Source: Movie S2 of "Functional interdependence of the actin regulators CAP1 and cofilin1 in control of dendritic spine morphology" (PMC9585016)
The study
The authors remove the actin-binding protein CAP1, the actin regulator cofilin1, or both from cultured mouse hippocampal neurons and examine dendritic spines, the small protrusions that carry most excitatory synapses, and the actin inside them.

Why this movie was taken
It is the CAP1-knockout example of a fluorescence recovery after photobleaching (FRAP) experiment; Movie S1 is the control. Neurons from mice with floxed CAP1 received active mCherry-Cre, which deletes CAP1, and GFP-actin, and were imaged live by confocal microscopy at 16-17 days in culture, at 35 °C. One channel, GFP-actin, is shown in false colour (apparently brighter colours for higher signal). The caption says a mushroom-like spine is filmed; a yellow asterisk sits beside a bright spot, presumably that spine, but its meaning is not stated. A spot 3 µm across was bleached. Printed clock: -10 to 300 s. Frame spacing is uneven: 2 s before bleaching, 1.5 s during, then 2, 5 and 10 s. No scale bar is visible.

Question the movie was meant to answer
How does GFP-actin fluorescence in a spine lacking CAP1 behave over time after bleaching?

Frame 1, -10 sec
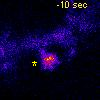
A dendritic spine is the postsynaptic half of an excitatory synapse, and actin filaments build and shape it. This one joins the dendrite by a short neck and widens into a broad head, in keeping with the mushroom-like type. GFP-actin labels monomers and filaments alike, so the head's much stronger signal than the shaft's probably reflects filaments concentrated there, although compartment thickness and focus also contribute. The actin is uneven: it is densest in a patch on the head's dendrite-facing side and thinner toward the far edge, perhaps a stable core beside a looser periphery, which one frame cannot establish.

In spines generally, most filaments treadmill, adding subunits at barbed ends and losing them at pointed ends within about a minute, while a smaller pool lasts much longer. Cofilin1 severs and disassembles filaments; in biochemical work CAP1 speeds pointed-end disassembly with cofilin and recharges the released ADP-actin with ATP for reuse. This neuron should lack CAP1, so either step could slow.

Bleaching will darken the actin already here. Unbleached monomers diffuse in within seconds, so later recovery mainly reports filament exchange, and any lasting deficit reports the stable pool. For now the spine is at its prebleach baseline, with abundant actin despite the CAP1 deletion; its turnover is still unknown.

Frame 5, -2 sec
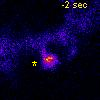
The spine's actin holds steady over these eight seconds: the head's total signal varies by only about 2%, its size and short neck are unchanged, and the shaft stays much dimmer. The dense patch also keeps its place, slightly to the dendrite-facing side of the head's middle, in all five frames, so the uneven actin distribution is a lasting feature of this spine. The bright points within the patch rearrange from one frame to the next, but no more than the noise would produce, so they cannot be read as filaments moving or assembling.

Constant total actin does not mean idle filaments. If subunits join and leave at equal rates, the amount stays level however fast they exchange, so this baseline is compatible with either normal or slowed turnover without CAP1. Nor does a fixed patch prove a stable core, since filaments can turn over in place. Bleaching is needed to tell resident actin from incoming actin. The head shows no obvious fading from imaging itself, which makes it a usable reference for the recovery.

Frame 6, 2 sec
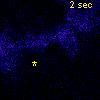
The spine has lost its visible GFP-actin because the laser destroyed the fluorophores, most likely without removing the actin. The head keeps only about 2% of its prebleach signal, and the dense patch and neck have gone dark with it within four seconds, far too fast and complete for disassembly. The filaments are probably still there, now built largely of dark subunits. The dendritic shaft keeps roughly three quarters of its signal, which rules out a general loss of focus and leaves a supply of fluorescent monomers beside the neck.

The shaft's own loss of about a quarter also reaches stretches well away from the spine. Probably stray bleaching light, or bleached monomers leaving the spine during the pulse, darkened part of the dendrite's actin pool. The spine will therefore be refilled from a diluted supply, so even complete exchange might not restore the old brightness.

No refilling is detectable yet, even by diffusing monomers. That says nothing about CAP1: too little time has passed, and monomers that entered during the bleach would also have been darkened. From here, returning signal should first report monomers crossing the neck, then new subunits replacing dark ones in filaments, the step that loss of CAP1 might slow.

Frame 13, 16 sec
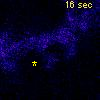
Fluorescent actin is now entering the spine and probably beginning to join its filaments. The head is dark at first, shows at most a trace by about 8 s, and by 16 s holds a faint, patchy signal clearly above background. It is still dimmer than the shaft and far below its prebleach level. Signal returns where the head was, which supports the earlier view that bleaching darkened the actin without dismantling the spine.

Free monomers usually equilibrate across a spine neck within a second or so, so a rise still continuing at 16 s suggests filament exchange, although a restrictive neck could also slow entry. The head outshines the gap between it and the shaft, which fits capture by filaments there, but a thin neck would look dim anyway. The shaft shows no obvious depletion.

Exchange therefore seems to continue without CAP1; whether it is slowed needs the later time course and the control.

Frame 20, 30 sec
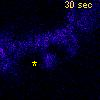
The spine keeps replacing bleached actin with fluorescent actin, and its head is refilling as a single compact structure. The faint, patchy signal of 16 s has become a rounded mass whose centre approaches the brightness of the shaft by 30 s. The gain is uneven from frame to frame, but the last few frames are consistently brighter than the first. The head has regained only about a fifth of its prebleach signal.

A rise that continues this long strengthens the case for filament exchange over simple monomer diffusion, although slow passage through the neck could still contribute. Fresh subunits are probably joining barbed ends while dark ones leave elsewhere. Single-molecule tracking in other hippocampal spines suggests short filaments with barbed ends spread through the spine (PMC2771285). The return across this head, with no resolvable rim-first pattern, fits such scattered assembly but is too coarse to locate the sites.

Without CAP1, then, part of the actin still turns over within tens of seconds. The remaining deficit could be slower filaments or simply unfinished recovery.

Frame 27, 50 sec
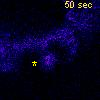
The spine is building fluorescent actin back into its filaments, and its head now holds at least as much signal as the dendrite that supplies it. The head stays close to shaft brightness until about 36 s, then becomes slightly brighter than most of the shaft from 40 to 50 s, while the shaft itself shows no steady change. This helps separate two explanations: monomers leaking slowly through the neck could at most equalise with the shaft, so a head that overtakes it is probably retaining actin in filaments, unless focus favours the head.

The signal is strongest in the middle of the head, roughly where the dense patch lay before bleaching, although the head may simply be thickest there.

If total actin is unchanged, dark subunits must be leaving as fresh ones join, so disassembly continues without CAP1, perhaps through cofilin1 or the related CAP2. The head remains clearly below its prebleach level, and its recovery is unfinished.

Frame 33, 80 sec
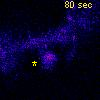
The spine is still loading fluorescent actin into its filaments, and the head now clearly outshines the shaft that feeds it. The head brightens mainly between 50 and 65 s. From 65 to 80 s it fluctuates with little clear further gain, while the shaft stays roughly constant. The wider gap between head and shaft strengthens the case for capture by filaments, since a leaky neck alone could not lift the head above its source.

The densest actin now lies in the dendrite-facing half of the head, with a dimmer zone toward the far edge, much as at the start of the movie. The spine is therefore probably rebuilding its original actin distribution, although tilt or focus could also produce this gradient.

In other spines most dynamic filaments exchange within about a minute. This head remains below its prebleach level at 80 s, which could reflect slower turnover without CAP1, a stable pool, or both. Whether its gain is truly levelling off is not yet clear.

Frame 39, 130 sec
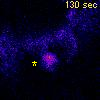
The spine's filaments are still exchanging dark subunits for fluorescent ones more than two minutes after bleaching. The head has regained about 40% of its prebleach signal at 80-90 s and nearly 60% at 130 s, while the shaft shows no matching rise. The small gain around 80 s was no plateau: within the frame-to-frame scatter, it fits one slow, continuous recovery. The head is accumulating actin well above its source, though a small focus shift could exaggerate the contrast.

The strongest signal remains in the dendrite-facing half, but the far side is also filling. That fits turnover throughout the head, with more filaments or greater thickness where it is brightest.

In other cultured hippocampal spines, GFP-actin recovers with time constants of roughly 10-25 s (PMC4736993, PMC4122166), so most recovery would be over by now. Here a single slow process is enough to describe the rise, so the main exchanging filaments seem slow themselves, with no separate late population required. Slow exchange is expected if losing CAP1 delays pointed-end disassembly or monomer recharging. Part of the deficit at 80 s was thus unfinished exchange rather than permanently stable actin. Spine size and culture conditions also affect the rate, so one spine without its control cannot establish the cause.

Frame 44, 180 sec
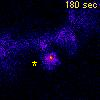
The spine's actin exchange is slowing as its filaments fill with labelled subunits. Its head reaches about 65% of its prebleach signal at 150 s, then stays near 60-65% to 180 s with no clear further rise. The head remains well above the shaft, so its filaments are holding the labelled actin they have captured. Most of the exchangeable actin has probably been replaced by now. The remaining gap could be a stable population, unfinished exchange, or the smaller supply of label, since the shaft itself is still about a fifth dimmer than before bleaching.

At 180 s a small, intense actin focus stands out within the dendrite-facing half of the head. It could be a dense filament cluster regaining label, but the surrounding head does not brighten with it, so noise or a small focus shift could explain it.

The shaft beside the neck's base behaves differently: it brightens over several frames, from about 160 s, while the shaft farther along does not. A local gathering of actin or the neck's base turning into focus could do this, and neither reading isolates an effect of losing CAP1.

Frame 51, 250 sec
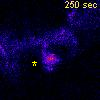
The spine's actin has come close to a new steady state, with only a slow gain left. From 180 to 250 s the head brightens and dims between frames but drifts from about 60% to 66% of its prebleach signal. Some of this may be focus, because the shaft rises slightly as well. Filaments in this state probably still exchange subunits, but labelled actin now leaves almost as fast as it arrives. Any remaining stable filaments would exchange over minutes or longer.

The intense focus seen at 180 s does not persist as a fixed cluster: its peak spreads, returns at 210 and 240 s, and fades again. The broader dense region around it stays in place, so the head keeps its actin-rich centre while its finer detail is unreliable.

The bright patch where the neck meets the shaft does persist, standing above the neighbouring shaft through 240 s, so it is a real local concentration of label or a lasting change in how the neck's base lies in focus. The neck itself shows from 210 s and by 250 s forms a continuous strand from shaft to head, almost as bright as before bleaching. Its actin has therefore regained label, though a small tilt or focus change may have brought it into view.

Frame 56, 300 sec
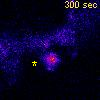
The spine is still gaining a little labelled actin as the recording ends. Its head holds about 70-73% of its prebleach signal from 260 to 300 s, steadily above the level of the preceding minute, so exchange is slow but may not be finished. The shaft remains about 15-20% dimmer than before bleaching. Measured against this reduced supply, the head has recovered further, perhaps to 80-85%, which leaves at most a modest stable pool. The actin-rich centre persists while its peak shifts from frame to frame.

The neck strand is clearest at 260 s, fades from 270 s and is barely visible at 300 s, while the patch where it meets the shaft brightens again at 290-300 s. With the head still bright, the neck is probably tilting or leaving focus rather than losing actin. The patch could be the neck's base or a local actin concentration.

Overall, this spine still exchanges most of its visible actin without CAP1, but gains continued beyond two minutes. That suits slowed turnover with much of the actin still replaceable; only comparison with controls, across many spines, can attribute it to CAP1 loss.

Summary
A dendritic spine holds its shape with actin filaments that continually gain and lose subunits. Before bleaching (-10 to -2 s), this spine without CAP1 kept a steady, actin-rich head far brighter than the shaft. By 2 s the laser had destroyed the GFP-actin fluorescence in head and neck, probably leaving the filaments in place, and the shaft had also lost about a quarter of its signal. Unbleached monomers then presumably entered from the dendrite and joined filaments as dark subunits left. Signal was faint at 16 s, and the head's centre was about as bright as the shaft by 30–36 s and brighter by 50 s. A head brighter than its source implies retention by filaments, since diffusion alone could only equalise them. The gain continued as one slow rise to about 150 s, then became small and uneven but still upward to 300 s. An actin-rich centre re-formed in the dendrite-facing half of the head, and the spine persisted throughout. Most of its visible actin is therefore replaceable within minutes.

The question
In this spine lacking CAP1, GFP-actin fluorescence falls to about 2% of baseline (2 s), then returns slowly and substantially: about 9% at 16 s, 20% at 30 s, 28% at 50 s, 40% at 80 s, 59% at 130 s, 65% at 150 s and 72% at 260–300 s, if the colour scale is read as linear. Half of the final level is reached at about 60–70 s, and one process with a time constant of roughly 85–105 s describes the curve. Because the shaft stays about a fifth dimmer after bleaching, the true recovery is probably higher, near 80–85%. Read the same way, the control spine of Movie S1 reaches half of its final level at about 22–28 s, with a time constant of roughly 32–37 s and a similar final level of about 75%. The CAP1-lacking spine therefore recovers two to three times more slowly but about as completely. This fits slowed exchange rather than a larger stable pool, as expected if CAP1 helps cofilin1 disassemble filaments. It is one spine against one, and recovery varies widely among spines, so attributing the difference to CAP1 needs many spines.

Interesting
1. The actin-rich centre returns in its original region, and by 300 s the centre, the dendrite-facing half and the far edge have each regained roughly two thirds to three quarters of their signal. Local nucleators or crosslinkers, perhaps near the synapse, may keep specifying where filaments concentrate, or the head may simply be thickest there. Confidence is moderate for the pattern and low for the cause. Imaging with a volume-filling dye and a postsynaptic marker would separate these.

2. Speed and completeness come apart: recovery is slower than in the control movie, yet the final level is similar. Losing CAP1 may slow every exchanging filament, through delayed pointed-end disassembly or monomer recharging, without locking more of them, while CAP2 may sustain what remains. Confidence is low from two spines. FRAP of many spines, with photoactivation to follow subunit loss directly and CAP2 also removed, would test it.

3. The shaft beside the neck base brightens from about 160 s, stays bright to 240 s, dims and returns at 290–300 s. It could be a local actin patch regulating entry into the spine, or the neck's base tilting into focus, as the neck itself comes and goes late in the movie. Confidence is moderate that it is more than noise and low for the cause. Longer three-dimensional imaging of actin, with a membrane marker and control neurons, would show whether it persists and depends on CAP1.

